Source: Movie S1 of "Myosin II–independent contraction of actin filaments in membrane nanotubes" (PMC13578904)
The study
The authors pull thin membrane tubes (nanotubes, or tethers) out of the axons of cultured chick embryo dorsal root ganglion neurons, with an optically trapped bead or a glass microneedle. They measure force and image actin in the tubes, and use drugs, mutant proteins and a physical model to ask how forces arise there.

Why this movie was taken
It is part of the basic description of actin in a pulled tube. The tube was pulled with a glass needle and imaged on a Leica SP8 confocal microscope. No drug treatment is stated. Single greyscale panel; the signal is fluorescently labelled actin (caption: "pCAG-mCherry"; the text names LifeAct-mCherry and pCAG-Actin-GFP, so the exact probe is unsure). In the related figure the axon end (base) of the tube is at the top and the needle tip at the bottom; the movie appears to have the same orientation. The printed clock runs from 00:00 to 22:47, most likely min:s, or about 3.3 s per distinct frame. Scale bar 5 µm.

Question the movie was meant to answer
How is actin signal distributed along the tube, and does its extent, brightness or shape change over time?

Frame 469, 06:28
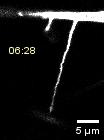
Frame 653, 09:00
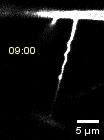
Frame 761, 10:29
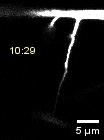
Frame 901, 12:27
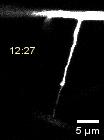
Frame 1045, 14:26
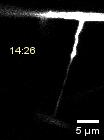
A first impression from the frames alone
Basal flow slows toward the axon, as if the core contracts along its length. Over roughly the same minutes, three features move basally at different speeds: the distal spot at 15-20 µm averages about 3 µm/min, the older swelling near 10 µm moves at about 1 µm/min, and the proximal knob at 3-4 µm at about 0.5 µm/min. Speed therefore rises roughly with distance from the axon. A bundle pulled only from its base would move at one speed, whereas distributed contraction or telescoping of overlapping filaments gives this gradient. Convergent flow also requires compaction, disassembly or export into the axon. Jamming near the base is an alternative. Travelling bends do not always fit (near 08:30-10:00 a corner outpaced the spot), but bends need not be material markers.

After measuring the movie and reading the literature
Actin slides back more slowly near the axon
Inside a membrane tube pulled from a nerve fibre, lumps of actin slide back toward the fibre and usually move more slowly close to it, as the authors already report, but the slowdown is irregular and does not match a core that shortens evenly along its length.

When actin lets go of the far end of a pulled tube it slides back toward the axon. The first reader saw lumps moving faster far out than near the axon and read this as contraction along the core.

Some tests cannot be run here: no filament marks, force, myosin label or drug is present, and the display is saturated near the axon. The cause is therefore untested, and the one test that can be run, speed proportional to distance, mostly came out against even contraction.

The observation is correct for the named frames. The outer spot moved at 4.0 µm/min at about 19 µm, the swelling at 1.2 at 11 µm, and the knob at 0.8 at 3.5 µm. Drift and repeated frames do not explain it.

Comparing features in the same frames, the outer one was faster in 5 of 9 pairs in this movie, 5 of 6 in Movie S2 and 6 of 6 in Movie S3, 16 of 21 in all. The pairs overlap and come from three tubes. So the direction of the gradient is common, and this movie is the least regular of the three. Its size is another matter: the speed ratio came within 30% of the distance ratio in 6 of 21 pairs. In this movie only the named window fits. In frames 1291-1420 the inner of two bright spots was faster, in 60 of 60 reseeded tracks. The outer spot nearly stopped at 15 µm and then ran at 7.6 µm/min closer in. A thin strand raced from the tip at 19 µm/min while the swelling ahead of it moved at 3.6, which suggests separate bundles. Two of the reversed pairs involve features in a buckled stretch, and the knob was itself a bend before it became a lump, so these need not follow filaments.

I favour episodic retraction against a dense basal column, with separately moving bundles as the main rival; uneven contraction also remains possible.

The source paper already reports the gradient: fastest near the tip, negligible near the base, used to argue against pulling from the base. Supplementary Fig. S5 marks the slopes, and panel (a), by eye this movie, carries 3.9, 0.7 and 22.5 µm/min on features I measured at 4.0, 0.8 and 19.3. The paper also attributes the pull to contraction without myosin II. Of the other papers opened, PMC8960877 is nearest: pulled tethers with twisting, inward-moving actin, but no speed profile in the passages read.

What is left is a caution: in this tube the gradient is intermittent and sometimes reversed, so alone it does not show even contraction.

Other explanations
1. Even contraction or telescoping, speed proportional to distance (about 15%). For: the named window, ratio 4.8 against 5.4 and 1.85 against 1.93; S2 and S3 have the right sign in 11 of 12. Against: near-proportional in only 6 of 21 pairs, reversed in 5 of 21 (one within error, one out of the main actin column in S2). Uneven contraction, strong in some stretches and times, is not excluded and shades into the best explanation.

2. Separate overlapping bundles retracting independently (about 25%). For: the strand at 19.3 µm/min beside a swelling at 3.6, far above the 1.3-fold ratio of distances; a 40 µm/min track in S2 beside one at 5.9, weak; the paper argues for multiple filaments.

3. Pull from the base at one speed (about 5%). For: comparable speeds in H/E. Against: outer faster in 16 of 21; the paper rejects it for low basal speed.

4. Non-material markers (about 5% as the whole explanation). The knob was a bend when fast and a lump when slow. This weakens knob/swelling and H pairs, not E/F.

5. Drift, splicing or display artefact: unlikely. Axon edge moved a few pixels and was subtracted; no duplicate kept frames. In S3 the bead itself moves, so its early pair may reflect tube shortening.

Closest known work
PMC13578904 (source, opened): same movie, same gradient, same contraction reading. What is left: counts for simultaneous pairs, and failure of proportionality in most of them.

PMC8960877 (passages opened): pulled tethers with twisting, buckling actin; a bead moved to the cell at 150 ± 131 nm/s. No speed profile in the passages read.

PMC9068697 (passages opened): cofilin-decorated actin at filopodium bases with kinks and waves. No velocity gradient in the passages read.

PMC5007339 (not opened, abstract): telescopic contraction of actomyosin networks in vitro; motor-driven.

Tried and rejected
Proportional speed for the whole movie: residuals little better than constant speed, 2 of 9 pairs. Link to refilling beyond a spot: left as a hint; track F goes the other way before removing distance (+0.24), the knob shows none after (0.15, circular-shift p = 0.6), the swelling is weak (p = 0.18), shift nulls are autocorrelated. Basal compaction from brightness: abandoned, saturated. My first draft said the swelling hardly moved while the strand raced in; measured, it moved at 3.6 µm/min, so that was withdrawn. S2 tracks are faint and partly defocused.

